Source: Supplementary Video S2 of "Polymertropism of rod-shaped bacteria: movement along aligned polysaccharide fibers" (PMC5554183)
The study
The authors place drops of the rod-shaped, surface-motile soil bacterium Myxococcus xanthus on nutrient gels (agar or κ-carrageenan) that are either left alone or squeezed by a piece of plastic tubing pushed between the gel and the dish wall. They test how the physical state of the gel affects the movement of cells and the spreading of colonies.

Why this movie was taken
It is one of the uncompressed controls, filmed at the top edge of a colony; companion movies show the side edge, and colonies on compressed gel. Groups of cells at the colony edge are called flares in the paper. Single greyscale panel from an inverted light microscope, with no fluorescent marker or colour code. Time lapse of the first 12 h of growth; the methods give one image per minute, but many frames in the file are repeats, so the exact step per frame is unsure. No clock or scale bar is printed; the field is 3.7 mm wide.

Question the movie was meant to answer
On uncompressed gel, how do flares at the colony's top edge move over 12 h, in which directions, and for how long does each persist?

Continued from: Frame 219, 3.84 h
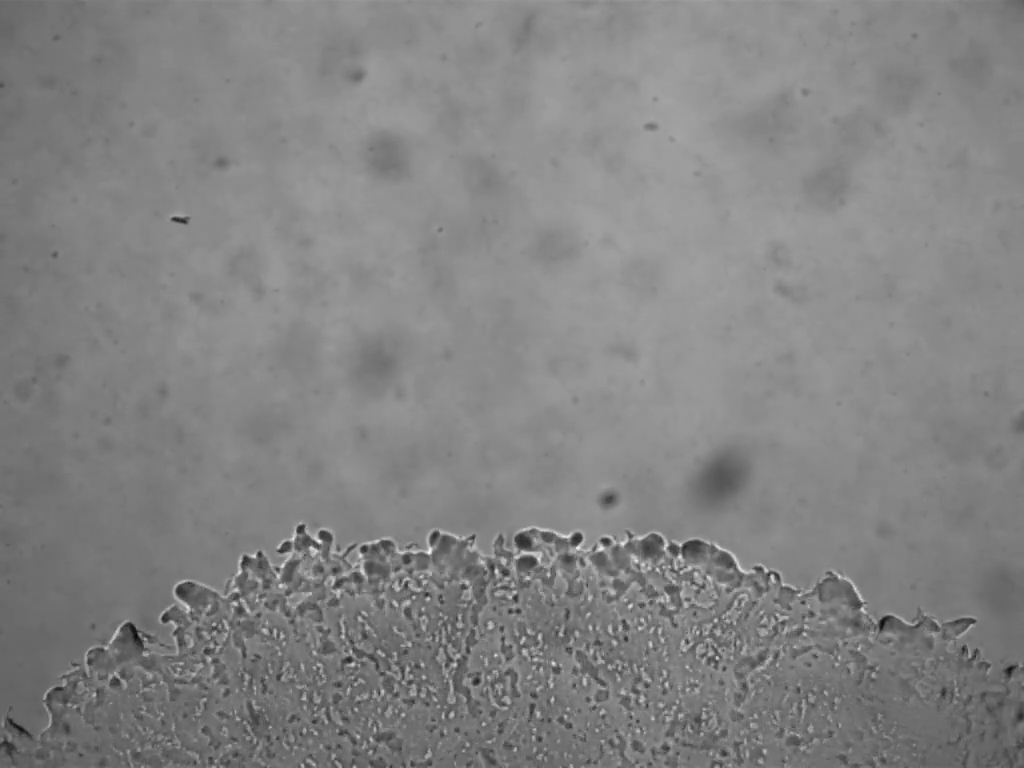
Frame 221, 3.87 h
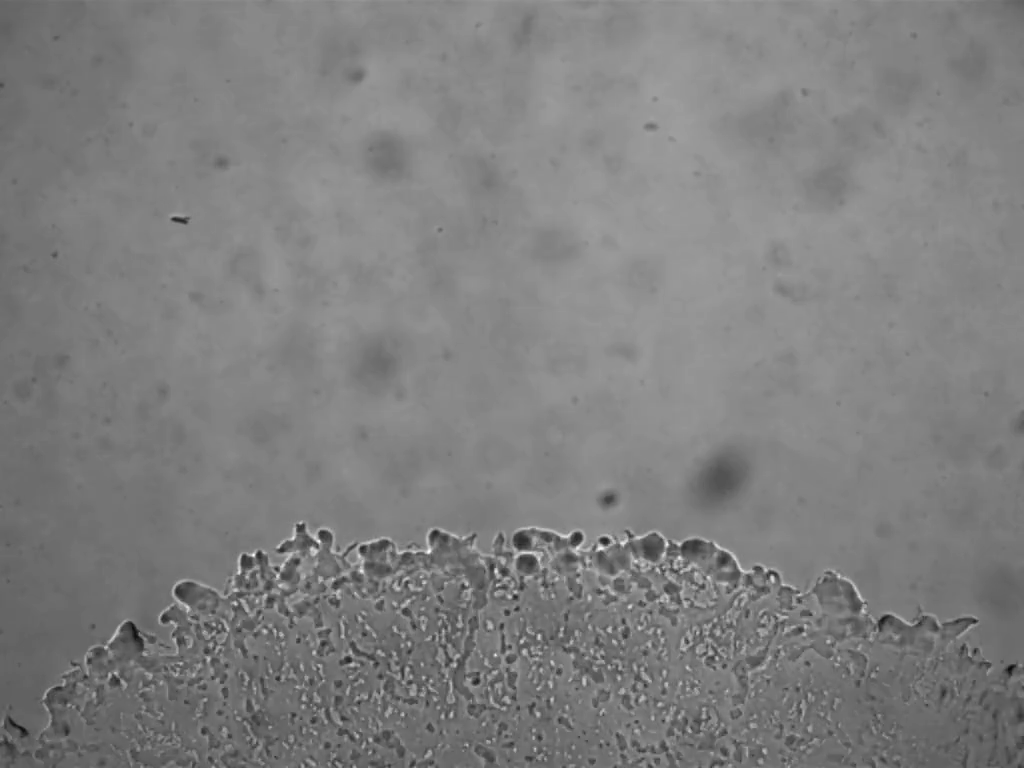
The flares keep reorganising but gain almost no ground in these two minutes or so, which is too short for more than a few micrometres of net travel. The leading groups on both flanks keep their bases, headings and approximate reach. The pointed flare on the far flank still runs almost along the rim while its neighbours face outward, so flares close together still follow different courses on this unstressed gel.

Cells rearrange more visibly just behind the front. At the crest, the dense clump beneath the arched group changes from flattened to rounder, while the gap between them persists. This would fit rods drawing together through pili and exopolysaccharide, although a small focus change could exaggerate it. The cord feeding the neighbouring broad lobe persists, looking thicker where it joins the lobe; cells may be collecting there before moving forward, but one short step cannot show which way they are travelling.

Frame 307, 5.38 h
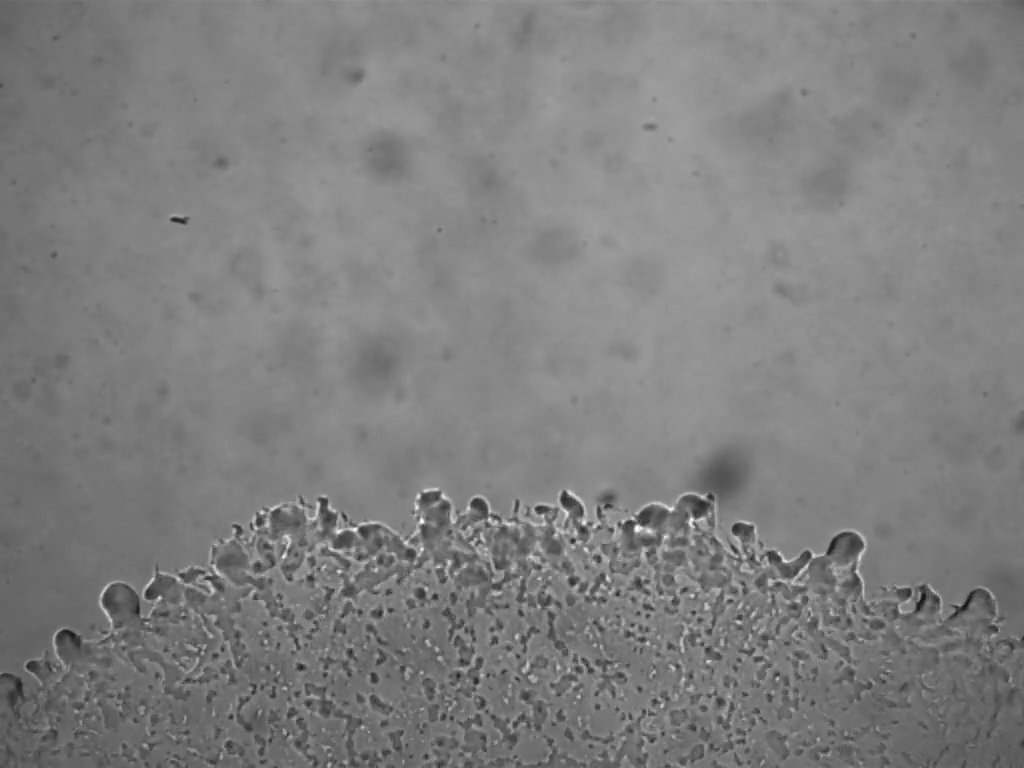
The colony repeats its cycle: merged lobes stall, sprout fresh flares, then begin fusing again. Until about 4.4 h the broad lobe on the far flank gains only about 20 µm. It then raises two corner points; the outer one becomes a finger, advances roughly 100 µm by 5.1 h (about 2 µm per minute), and swells into a rounded head. Cells at a few points probably align and move out together by pili, while cells following them pile up in layers at the tip.

Beside the crest, slender fingers arise from a smooth front at 4.4–4.9 h, thicken, bend and partly fuse by 5.4 h, so several keep separate identities for less than an hour. The larger flank flares last longer. The flare that ran along the rim has given way to an outward-facing head, showing that headings are temporary; overall travel stays outward.

Inside, the bright gaps and long cords fade, leaving small scattered clumps, perhaps because cells spread into the gaps or move forward.

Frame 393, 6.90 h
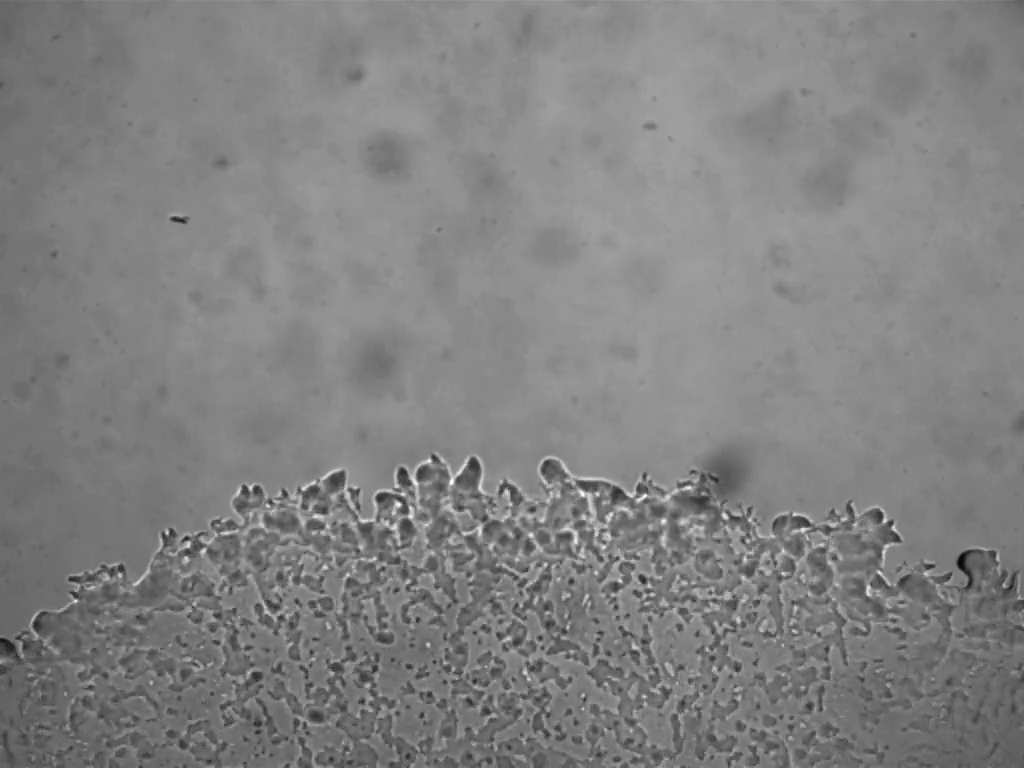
Flares keep turning over while the colony advances: much of the edge gains about 80–130 µm in 91 minutes, or 1–1.5 µm per minute. The big rounded flare on the far flank first swells, widening by nearly half by 5.9 h, probably because cells enter from behind faster than its front advances. From about 6.4 h its smooth front breaks into small spikes pointing several ways. Probably, crowded rods align in small packs and pili pull each pack out separately.

On the opposite flank, rounded heads flatten into the rim before spikes reappear. Yet some flares last: one near the crest survives the whole interval, drifting slightly sideways, and the outermost dark wedge sharpens, then curls into a hook. Outward travel with individual turns still fits a gel without a guiding grain.

Behind the front, lobes merge into a deeper band. Farther inside, small clumps join into larger patches and cords, so the fading I described at 5.38 h was temporary; cells are probably regrouping, with some division possibly adding to them.

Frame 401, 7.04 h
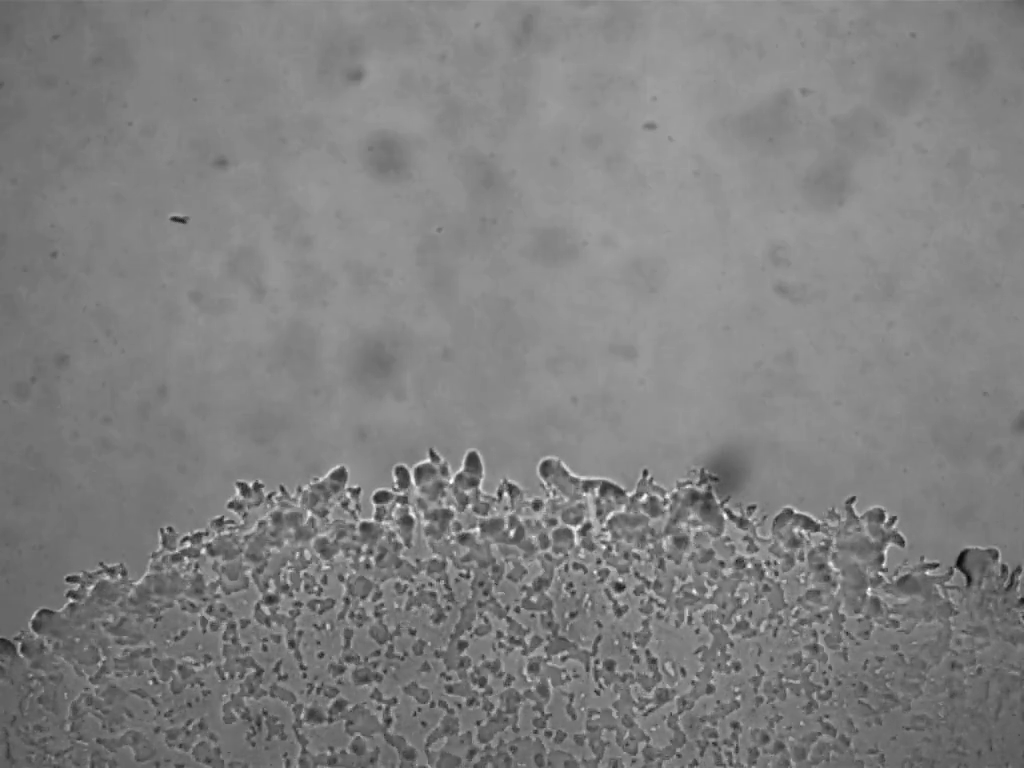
The flares keep moving on separate schedules, so the front gains ground at only a few points in these 8 minutes. Beside the crest, one tapered flare advances roughly 20 µm, about 2–3 µm per minute, and its tip becomes rounder and more upright; cells are probably still arriving behind its leaders. The spike next to it gains slightly less, while the larger rounded head beyond them shifts a little sideways with almost no outward gain, as if its cells were turning or reversing.

Other groups change form instead of reach. On the near flank, a rounded head splits into small spikes, the breakup seen earlier in the far-flank flare, whereas an arched group near the crest draws into a compact knob. The outermost dark hook broadens and flattens, so its curl was brief although the flare persists.

Behind the front, clumps and cords are rearranged within minutes, far more than the edge. Motile cells there probably join and leave groups continually, with little net outward transport.

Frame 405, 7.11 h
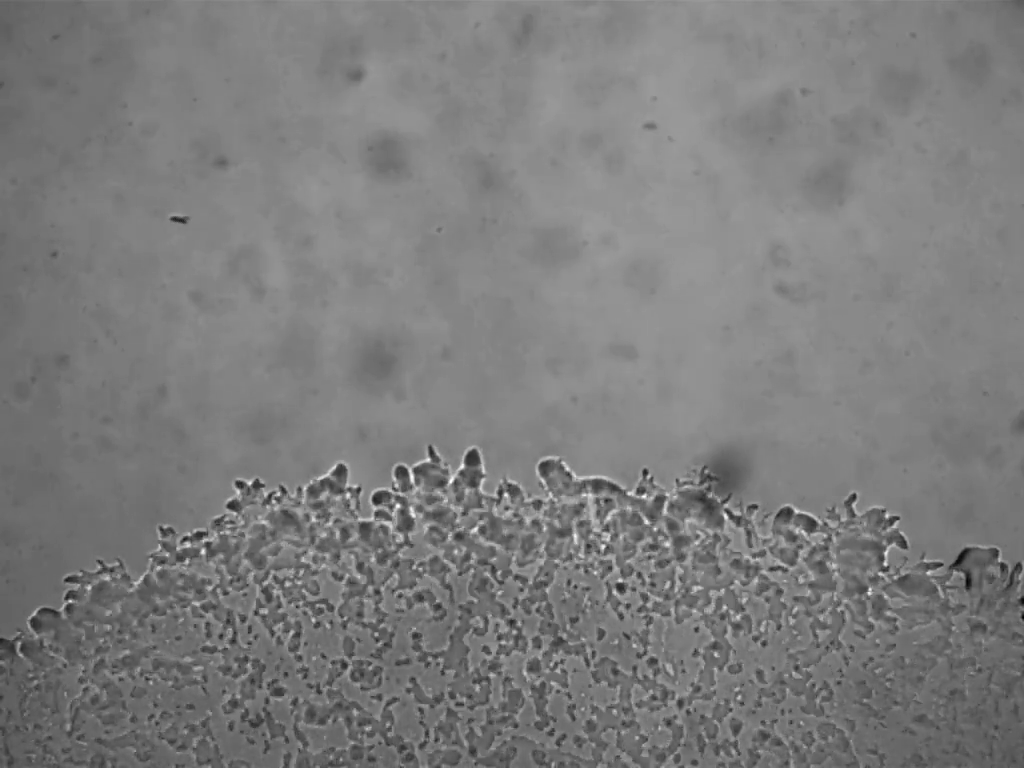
The flares keep reshaping themselves while the colony gains almost no ground: in about four minutes few tips could move more than 5–15 µm. The upright flare beside the crest gains roughly 10 µm at most, and its head now stands out from a broader base, as if its leaders are still moving outward while cells collect behind them. The larger rounded head next to it changes from a tilted finger to a broader, blockier lobe with no clear advance, probably because its cells are spreading sideways or reversing. The outermost dark flare again draws one corner into a point, so its edge keeps changing while the group persists.

Just behind the crest, several distinct rounded clumps lose their outlines within minutes and blend into a more continuous band. Their rods probably spread into neighbouring groups, although a slight focus shift could soften the borders too. Deeper inside, one compact dark clump persists while most patches around it are rearranged, so groups there differ in how long they hold together.

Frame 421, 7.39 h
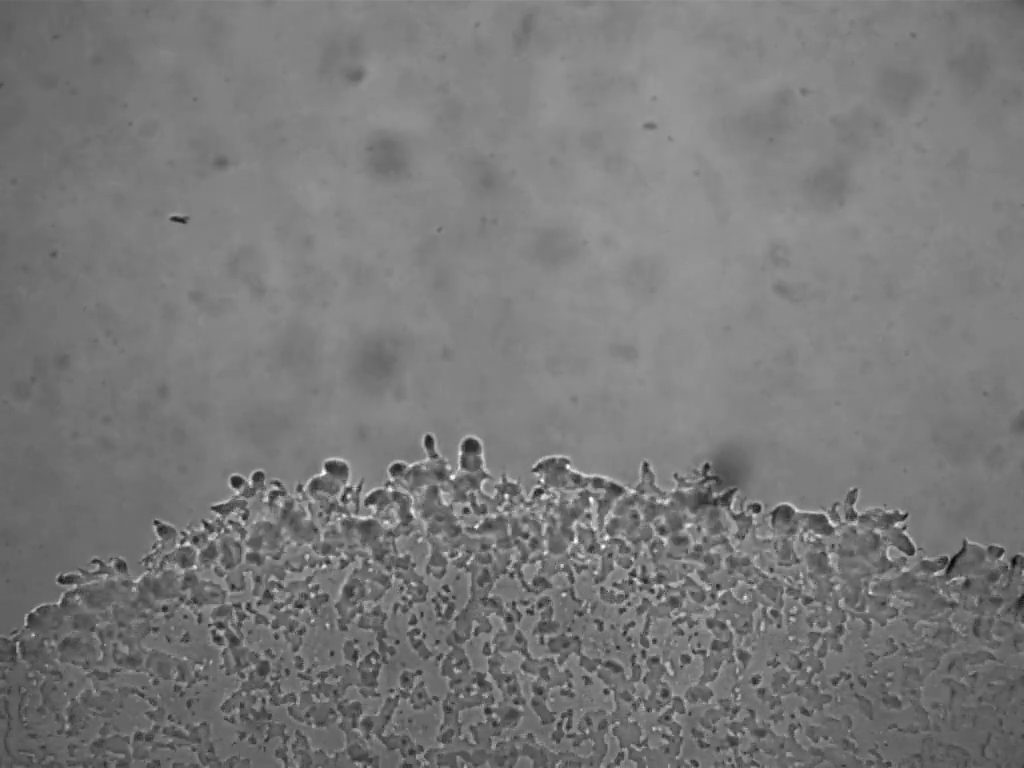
The leading flares advance, then slow as their tips swell. In about 17 minutes the upright flare beside the crest and the slender spike next to it each gain roughly 35–45 µm, averaging 2–3 µm per minute, with most of it in the first half. The upright flare narrows to a point while moving fastest, then rounds into a dark, blunt head. The spike keeps a thin stalk but becomes club-shaped. Leaders probably slow or reverse while followers keep arriving, so rods crowd at the tip, perhaps in several layers.

Other flares spread sideways instead. On the near flank, a tilted finger widens into a rounded head with only about 20 µm of outward gain, while the farthest rounded head flattens into the rim. The outermost dark flare on the other flank loses much of its dark body and becomes a broad lobe with a pointed corner, probably as piled cells thin out. Behind them, clumps and cords are rearranged throughout, still without a common heading.

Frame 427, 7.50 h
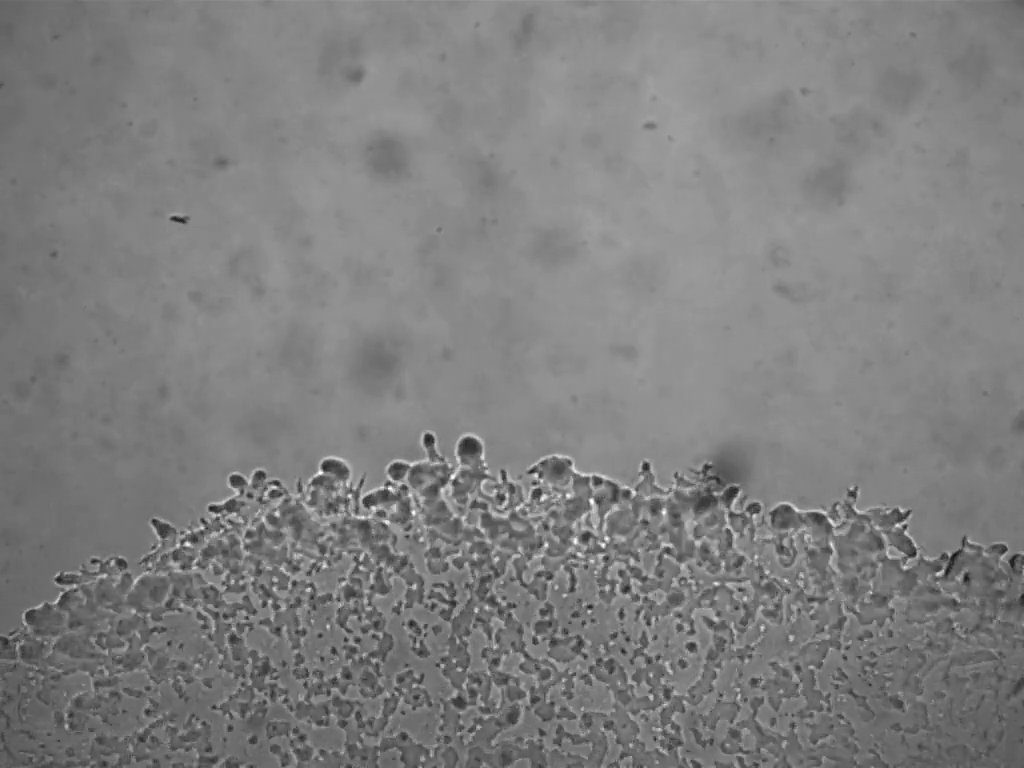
The two leading flares have slowed and are thickening, the same stall after advance seen in earlier cycles. In these six to seven minutes their tips gain at most about 10 µm, while the upright flare's blunt head swells by roughly a fifth into a dark dome. Its leaders have probably slowed or begun reversing while followers keep arriving, piling rods into layers held by exopolysaccharide. The slender spike beside it keeps its club shape and stalk.

The broad crest lobe also trades reach for shape, changing from flat-topped to domed while keeping one pointed corner. On the far flank a pointed group rounds into a compact knob, so heads form with little travel.

Inside, the small clumps are rearranged within two to four minutes, while the larger gaps between them keep recognisable outlines. The turnover is steady from minute to minute, and shifts of only about 4 µm per minute would account for it, close to the speed of single gliding cells in other work (PMC2230681). Motile rods that move to and fro, probably joining and leaving clumps, are therefore enough to explain it, with little net outward transport.

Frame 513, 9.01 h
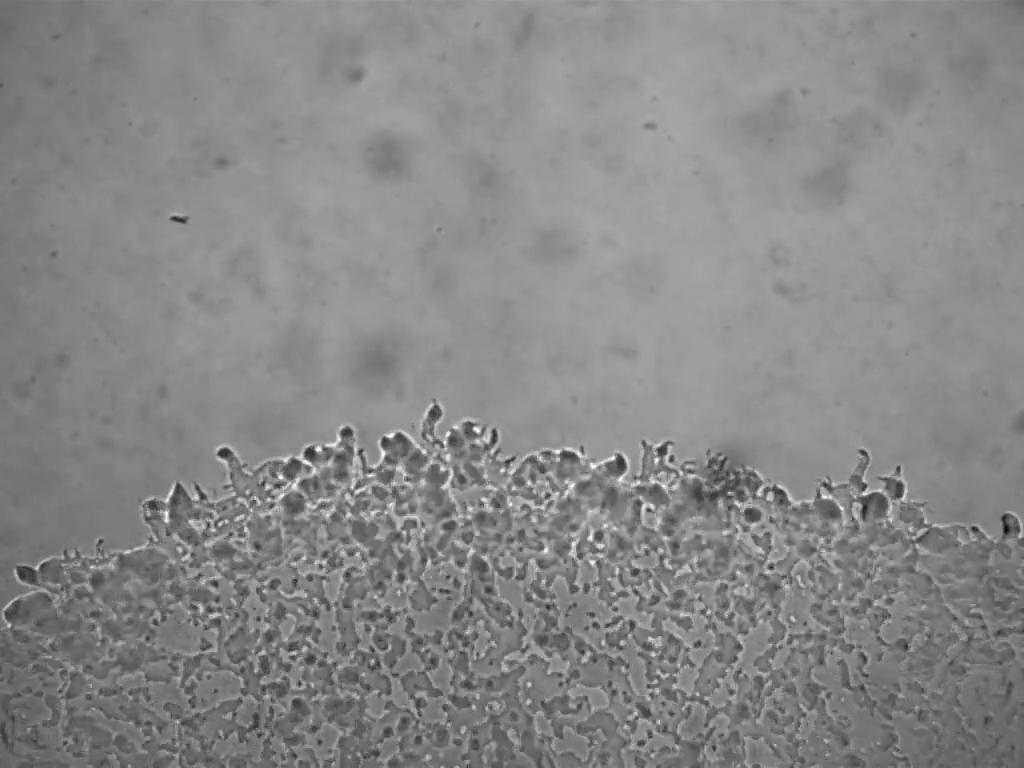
The flares keep cycling, and their lifetimes now differ clearly. The upright flare's dome swells and rounds until about 8.0 h, then flattens, and by 9.0 h its front has broken into small lobes and spikes. It gains only about 55 µm in 91 minutes. Its crowded rods have probably realigned into small packs that pili pull out separately, so the group survives while its single head does not.

The slender spike beside it persists throughout, about two hours since I first followed it. It gains roughly 110 µm, about 1.2 µm per minute, bending and narrowing at the tip; it probably stays separate because few cells join from its sides.

On the far flank a finger advances about 110 µm by 8.5 h (nearly 2 µm per minute) and a little more by 8.7 h, then stalls with a bent tip, while on the near flank a new finger grows obliquely and ends in a knob. The broad crest lobe flattens with little gain, cells gathering into a knob at one end. Headings remain outward overall but individually variable.

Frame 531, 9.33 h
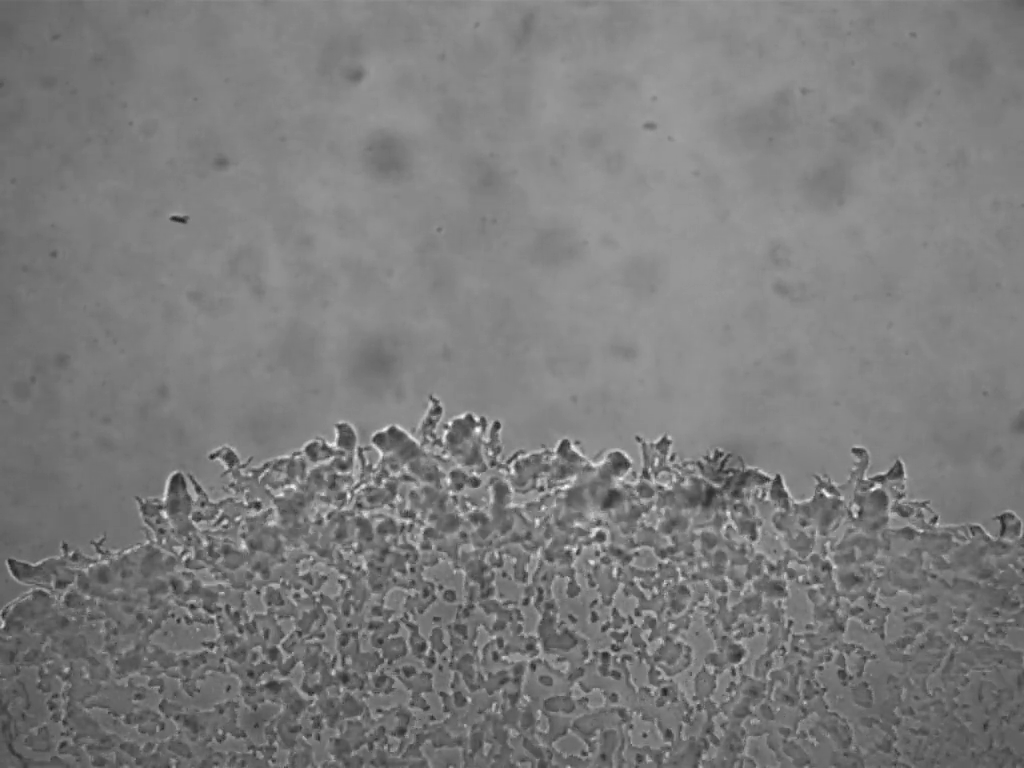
Flares keep advancing at scattered points while others stall or come apart, so the edge gains about 17 µm on average in these 19 minutes, 0.9 µm per minute. On the near flank, a pointed flare lengthens by roughly 40–50 µm, about 2–2.5 µm per minute, and broadens into a rounded dark body; cells are probably still entering behind its leaders. Nearby, the oblique finger barely gains ground and its compact knob loosens into a ragged, forked tip, probably as its rods turn or separate into smaller packs.

The slender crest spike survives with at most about 15–20 µm of gain, its swollen tip narrowing again, so crowding at a tip can be reversed. The stalled far-flank finger also persists, its bent tip becoming blunt, while its neighbour spreads into a pointed wedge and a fresh spike rises from the rim closer to the crest. Advance still depends on each group rather than a shared heading.

Inside, many small clumps give way to broader patches with clearer gaps, suggesting regrouping, though focus may sharpen these borders.

